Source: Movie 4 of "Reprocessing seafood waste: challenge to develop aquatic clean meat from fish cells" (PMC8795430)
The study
The authors grow a fibroblast-like cell line, called deSc, from cut fin tissue of the thread-sail filefish Stephanolepis cirrhifer. They change the culture medium, serum and flask coating, without genetic manipulation, and watch how the cells respond, with cultured fish meat as the long-term aim.

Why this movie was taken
It records the neural induction condition. Cells were seeded in L-15 medium with 10% FBS in a collagen I coated flask; 24 h later they were washed and given KBM Neural Stem Cell medium with 1X Neural Induction Supplement (a table in the paper also lists FBS for this condition). Culture was at 25 °C without added CO2. Single panel, greyscale transmitted light, no fluorescent marker. The methods state one photograph every 60 s; many frames in the file are repeats, so the real time per frame is unsure. No clock or scale bar is visible in the first and last frames; the paper gives the original cells as about 20–50 µm in size.

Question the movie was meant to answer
How, if at all, do the shape, number and behaviour of the cells change over time in this medium?

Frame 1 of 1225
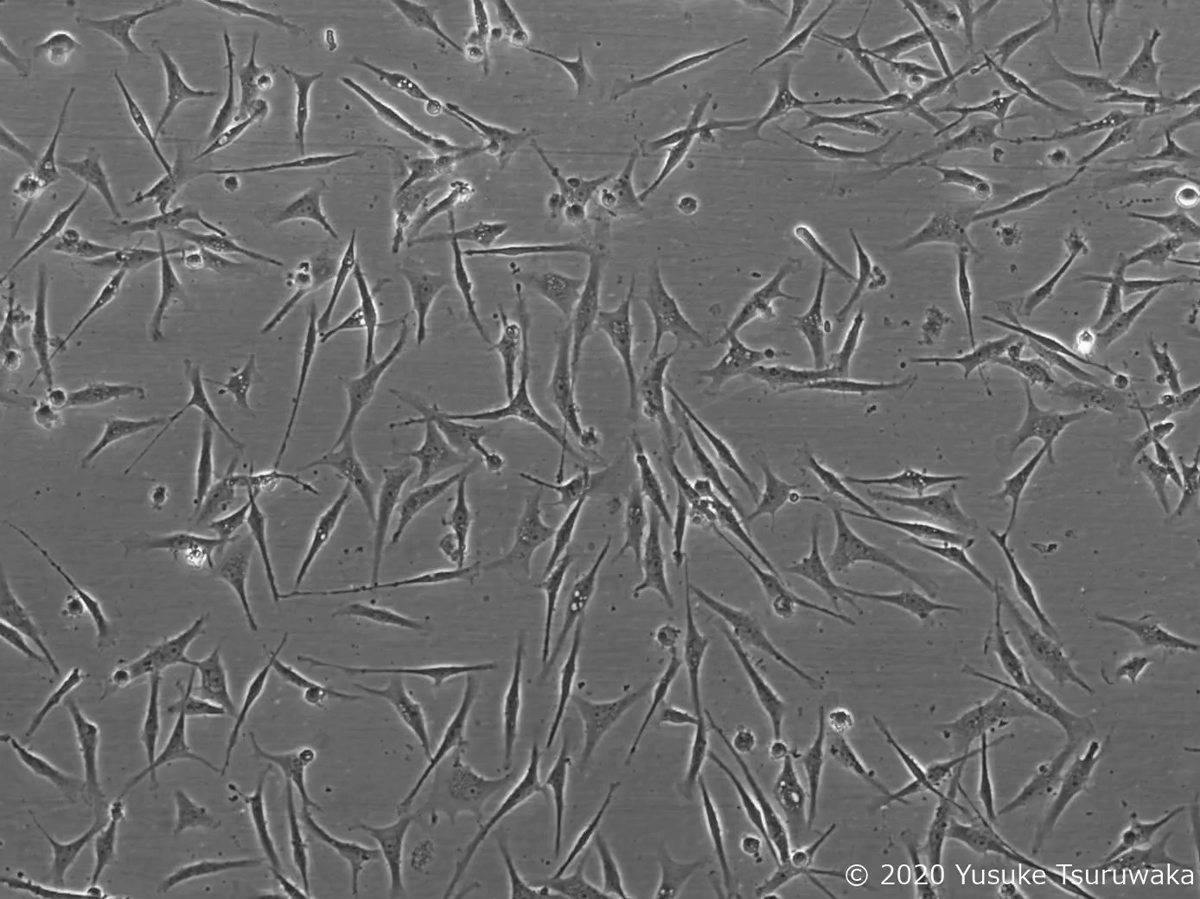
These are deSc cells, fibroblast-like cells grown from filefish fin, crawling on collagen I. Cells of this kind normally grip collagen through integrins, pull on it with actomyosin, and move by extending a protrusion at one end and retracting the other, while serum growth factors keep them spreading and dividing. The experiment swaps the serum-rich L-15 for neural stem cell medium with an induction supplement, asking whether altered signalling alone can change cell shape, number and behaviour.

At the start the population is well attached and sub-confluent, with bare collagen left to move into. Most cells are polarised spindles with two tapering ends, and a minority are triangular or star-shaped with three or more processes, probably cells spreading or choosing between competing fronts. Neighbours lie roughly parallel in places, as fibroblasts often do when contact guides them, but no continuous sheet has formed. Several cells hold refractile granules, probably vesicles or lipid droplets. A few rounded, bright cells could be dividing, detaching or dying; one frame cannot tell which.

Long, thin processes are therefore already present, so slenderness alone will not indicate a neural fate. Without a marker, the movie can report morphology and behaviour, but not identity.

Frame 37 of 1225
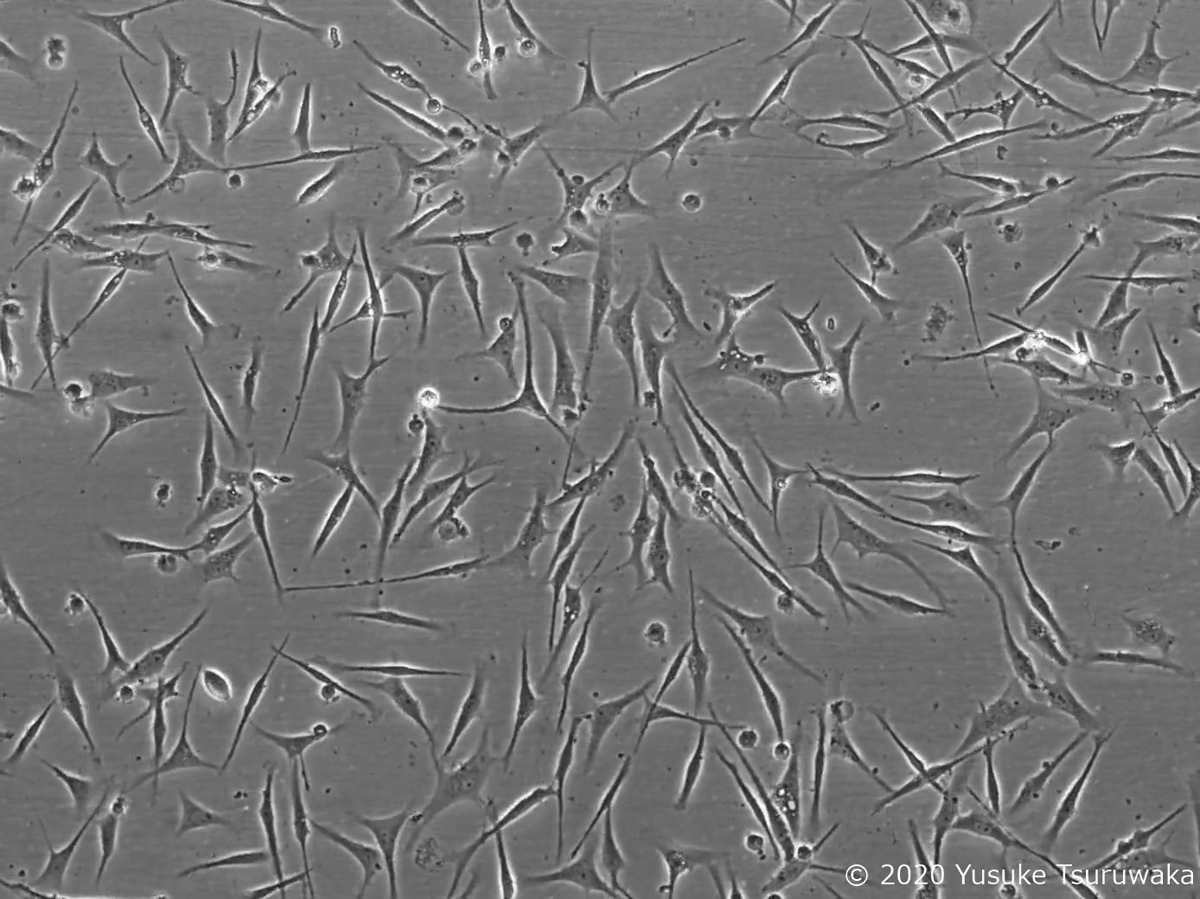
The deSc population keeps its fibroblast behaviour: cells extend and withdraw processes and shuffle past neighbours on the collagen, with no collective change of shape. A long horizontal spindle in the upper middle shortens into a compact, angular cell, as expected when actomyosin pulls in a trailing process whose adhesions have released. A thick, refractile rod near the centre right does the same: it draws in its blunt end and flattens into one slender spindle beside a neighbour that was there from the start. The three-armed cell in the centre holds its arms almost unchanged, so motility varies between cells.

Some cells also fail. The rounded cell near the upper left corner shrinks into small dark bodies that never respread, which favours death over division. Beside the three-armed cell, a new bright body appears with a lumpy surface before becoming rounder; another long cell to its right develops a bright, knotted end. Both could be collapsing through blebbing, though mitotic rounding is possible for the first. A smooth oval cell at the lower left is a better candidate for entering mitosis. Medium stress could explain the losses, but ordinary turnover could too.

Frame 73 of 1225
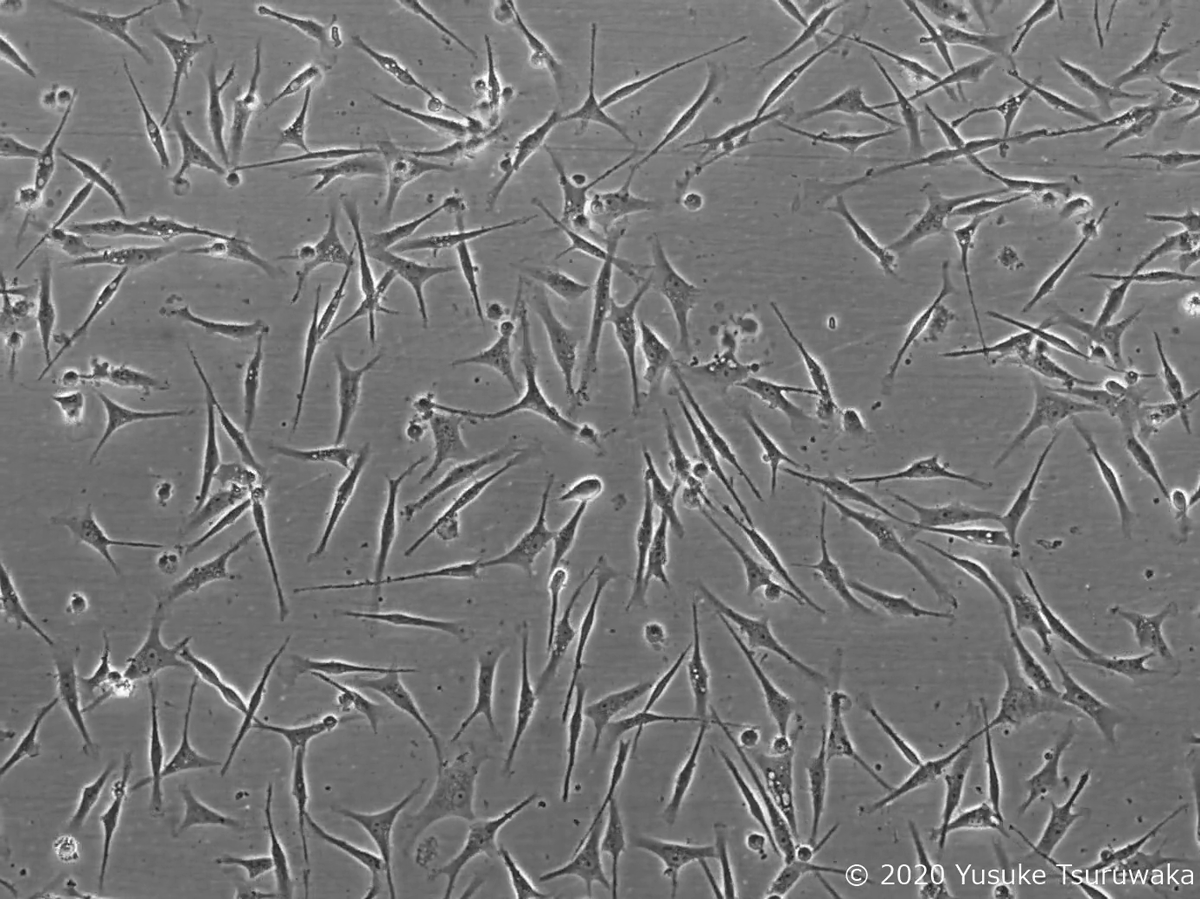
The deSc population is now turning over in both directions. The smooth oval cell at the lower left was indeed mitotic: it pinches into two rounded lobes, then the daughters flatten and lengthen end to end on the collagen. The cells therefore still complete cytokinesis and re-adhere in this medium.

Death continues alongside. The bright body beside the three-armed cell collapses into small dark remnants without forming daughters, so mitosis there is now unlikely. Right of centre, a branched cell retracts against the granular cell below it, throws up bubbles that merge into a bright ball and then disperses as dark globules, consistent with apoptotic blebbing. The granular cell itself stays flat and attached, with some of those globules lying against it. A nearby lumpy cell shrinks to residue, and its spindle neighbour shortens to a stub.

Survivors still remodel quickly. One small spindle withdraws, briefly rounds against a clump of debris, then re-extends along a new axis, probably by rebuilding its actin front and adhesions. A new smooth, teardrop-shaped cell near the centre may be entering mitosis. No shared neural-like change has appeared.

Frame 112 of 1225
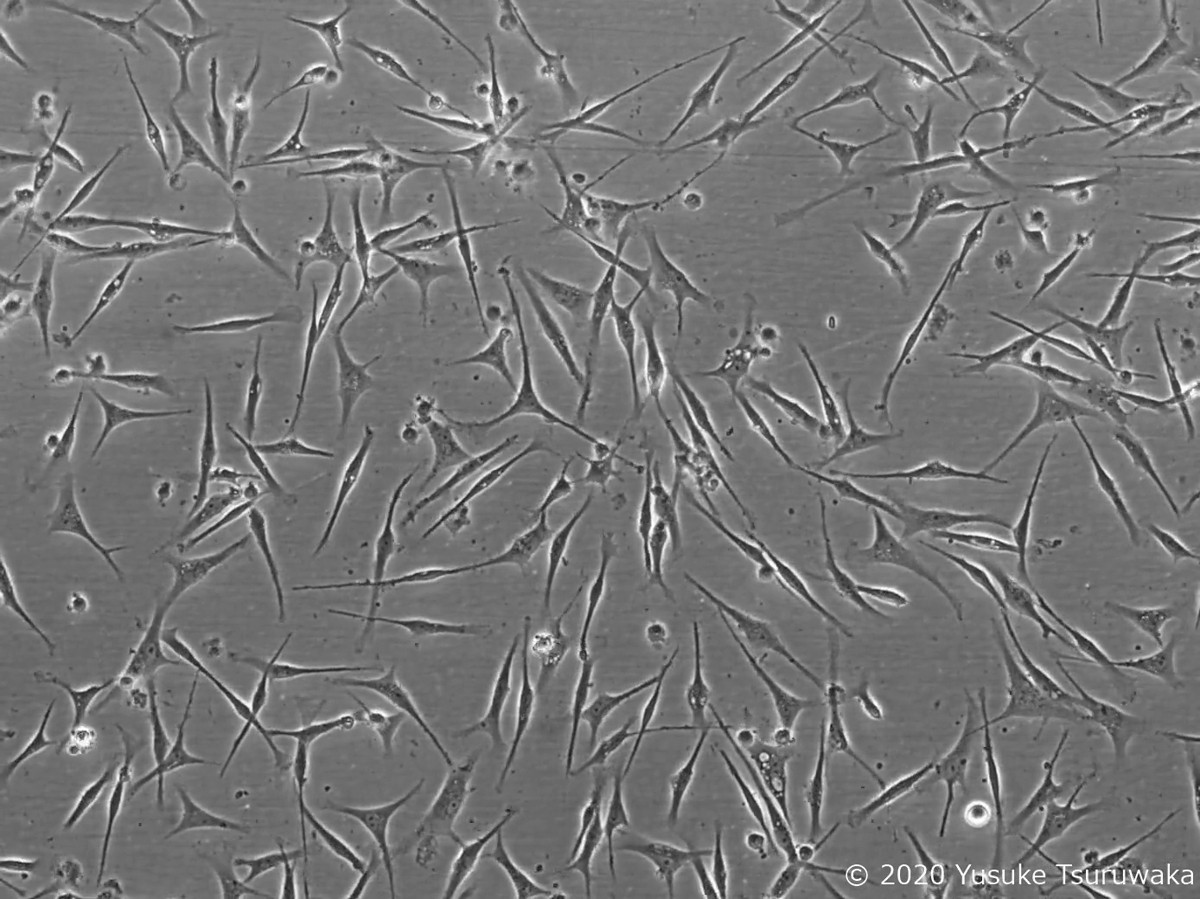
The deSc cells go on dividing and dying side by side in this medium. The teardrop-shaped cell near the centre was mitotic: it rounds up, splits into two lobes, and its daughters soon regain adhesion, one small and tapered, the other star-shaped with short processes near an arm of the three-armed cell. Because those processes appear as the cell respreads after division, they are better read as re-adhesion than neural differentiation.

A slender cell just below that pair draws down against a flat, vacuole-bearing neighbour and rounds similarly, but becomes a lumpy bright body without forming daughters, probably through apoptotic blebbing. Near the upper-centre cluster, a spindle retracts into a bright body that likewise breaks into dark remnants. A smooth, round cell at the lower right may be in mitosis, but has not divided.

The granular cell right of centre remains attached and contracts into a star, still flanked by the globules its neighbour left, so contact with dying material does not by itself kill it. Most survivors remain mobile spindles.

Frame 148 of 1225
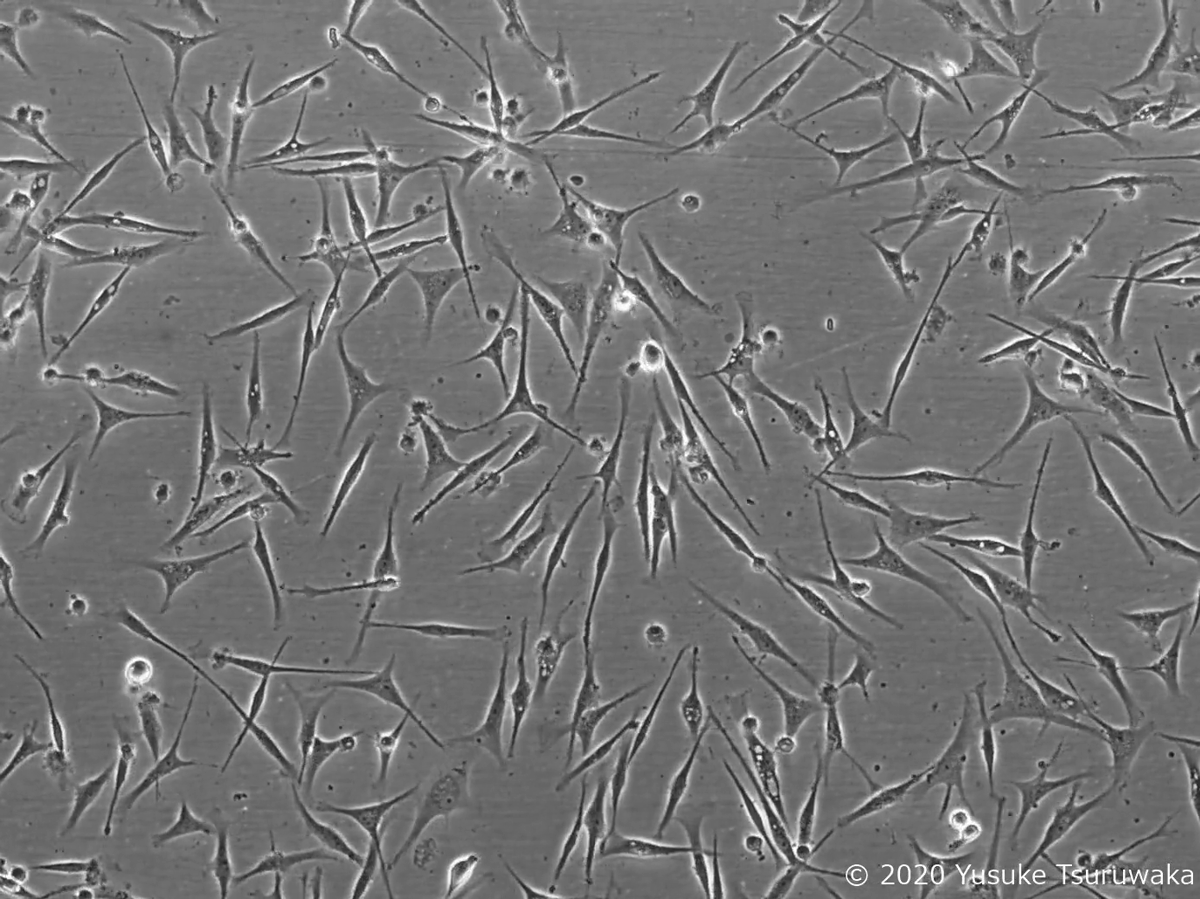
Division continues in the neural medium: the smooth, round deSc cell at the lower right was mitotic, as suspected. It cleaves into two lobes about midway through the interval, but the daughters stay rounded and have not yet respread.

Other cells are letting go of the collagen. At the lower left, an angular cell first loses its bridge to a triangular neighbour, then quickly retracts into a bright, smooth sphere. A central spindle draws up into another sphere. Both fit mitotic rounding, in which cells usually dismantle adhesions and stiffen their cortex, but detachment before death remains possible until they divide or break up. Just above the central sphere, a lumpy bright body appears and shrinks without forming daughters, more like blebbing death.

Below centre, the lumpy body shrinks to a dark remnant that stays on the vacuole-filled spindle it had collapsed against. A living cell thus carries what is left of a dead one; whether it is stuck to the surface or being taken in cannot be told without a marker. Most survivors remain spindles, with no collective neural-like change.

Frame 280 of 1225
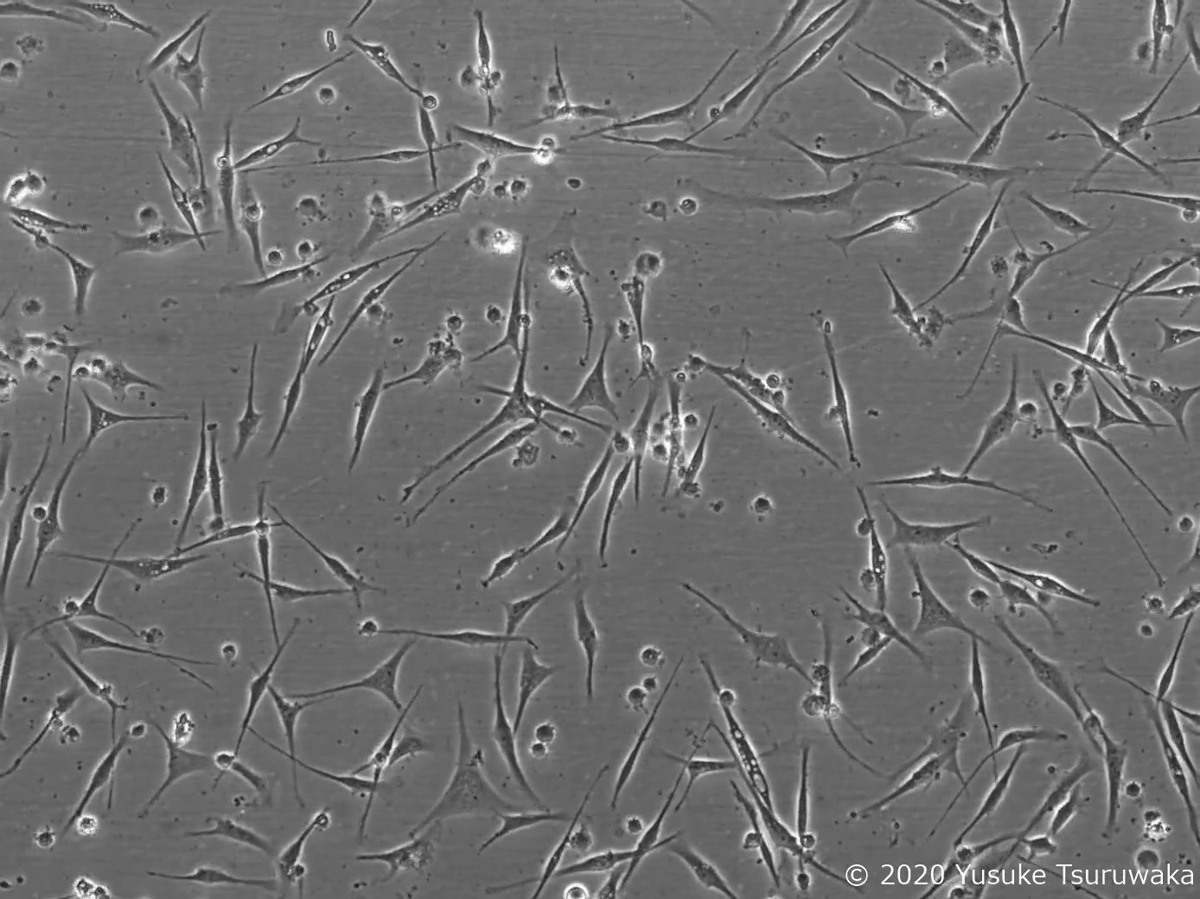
The deSc population is now losing cells faster than it replaces them. The fan of near-parallel spindles beside the three-armed cell breaks down: during the second half of the interval its cells retract and throw up lumpy, bright surfaces, then leave clusters of small round remnants on opened collagen. That sequence fits apoptotic blebbing. Deaths across the field argue against purely local damage and make a poor match between medium and cells more likely than before, though without a control I can't exclude other stresses.

Division persists at several sites. The lower-left sphere was mitotic: it soon cleaves and both daughters spread, although one later rounds up again and turns lumpy. Near the lower edge and below centre, two more cells round smoothly, split and re-adhere as daughters. The central sphere behaves differently. It roughens and leaves a string of fragments, then its main body flattens back onto the collagen without a second living daughter, so failed division and recovery from detachment both fit.

Sensitivity differs between cells: the three-armed cell survives and a flat cell near the lower edge spreads broadly, whereas the vacuole-rich spindle below centre rounds, blebs and ends as globules. Survivors look sparser, but no shared neural-like shape has emerged.

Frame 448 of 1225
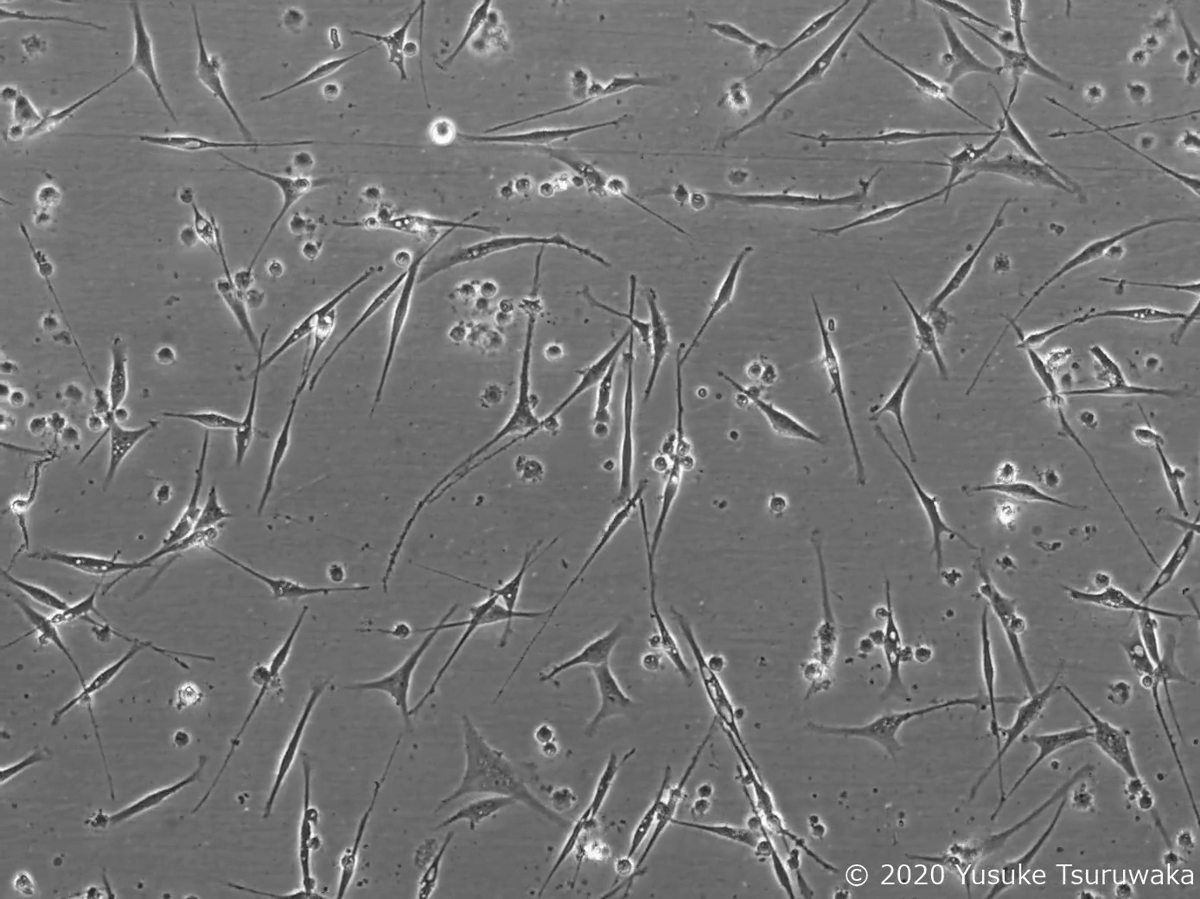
The deSc population keeps thinning, although it still divides. Round remnants build up and bare collagen widens between survivors. Beside the three-armed cell, a small star-shaped cell held on among dark globules for most of the interval, then gave way to pale lumps. A lumpy body near it collapsed to residue, both consistent with apoptosis.

At the lower edge a smooth sphere cleaves early, and its daughters taper and regain adhesion. On the right, one cell rounds, separates into two bodies and stretches out end to end, very probably another division; later a neighbour rounds, splits and respreads, but by the end one of its apparent daughters is already bright and lumpy. Cytokinesis therefore still works, while survival afterwards does not keep pace with the losses.

Survivors can still rebuild their shape. Above the three-armed cell, a fan-shaped cell spreads early where a knotted cell had been, then narrows into a long, curved spindle. The three-armed cell itself withdraws its side processes late and lengthens its lower arm. These long, fine arms could simply reflect fibroblasts stretching in open space; they do not show neural fate. Near the top, a thick spindle rounds into a smooth, bright sphere but remains undivided.

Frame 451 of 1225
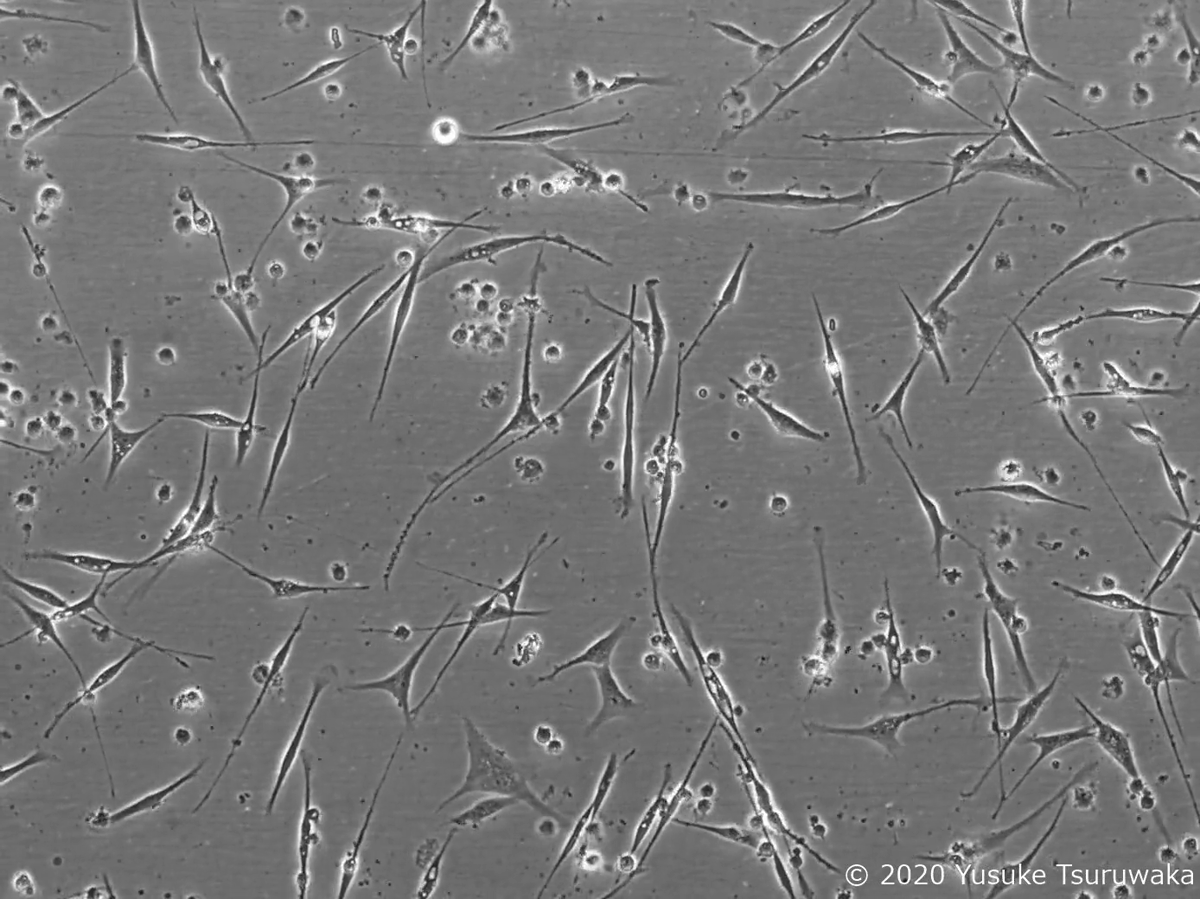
The deSc survivors make only local adjustments here. Brightness jumps and nearly twice as much of the field changes as between neighbouring frames, so recording may have paused and speeds cannot be judged. Below the bright sphere near the top, a granular spindle shortens its long trailing process, probably as rear adhesions release and actomyosin pulls it in. On the right, a horizontal cell withdraws the arm that touched its oblique neighbour; the tip thickens and roughens, and the contact opens. Just below, a cell that had apparently respread after a recent division, already bright and jagged, contracts further into a lumpy body, more like blebbing under stress than a new mitosis.

At the left edge, a knotted cell with a thin process gives way to a compact, dark remnant, which favours death. A lumpy body now lies on bare collagen below the crossed spindles left of centre; with no rounding cell seen at that spot beforehand, it could be drifting debris.

The bright sphere stays smooth and undivided, so its fate is still open. No new division or neural-like change appears.

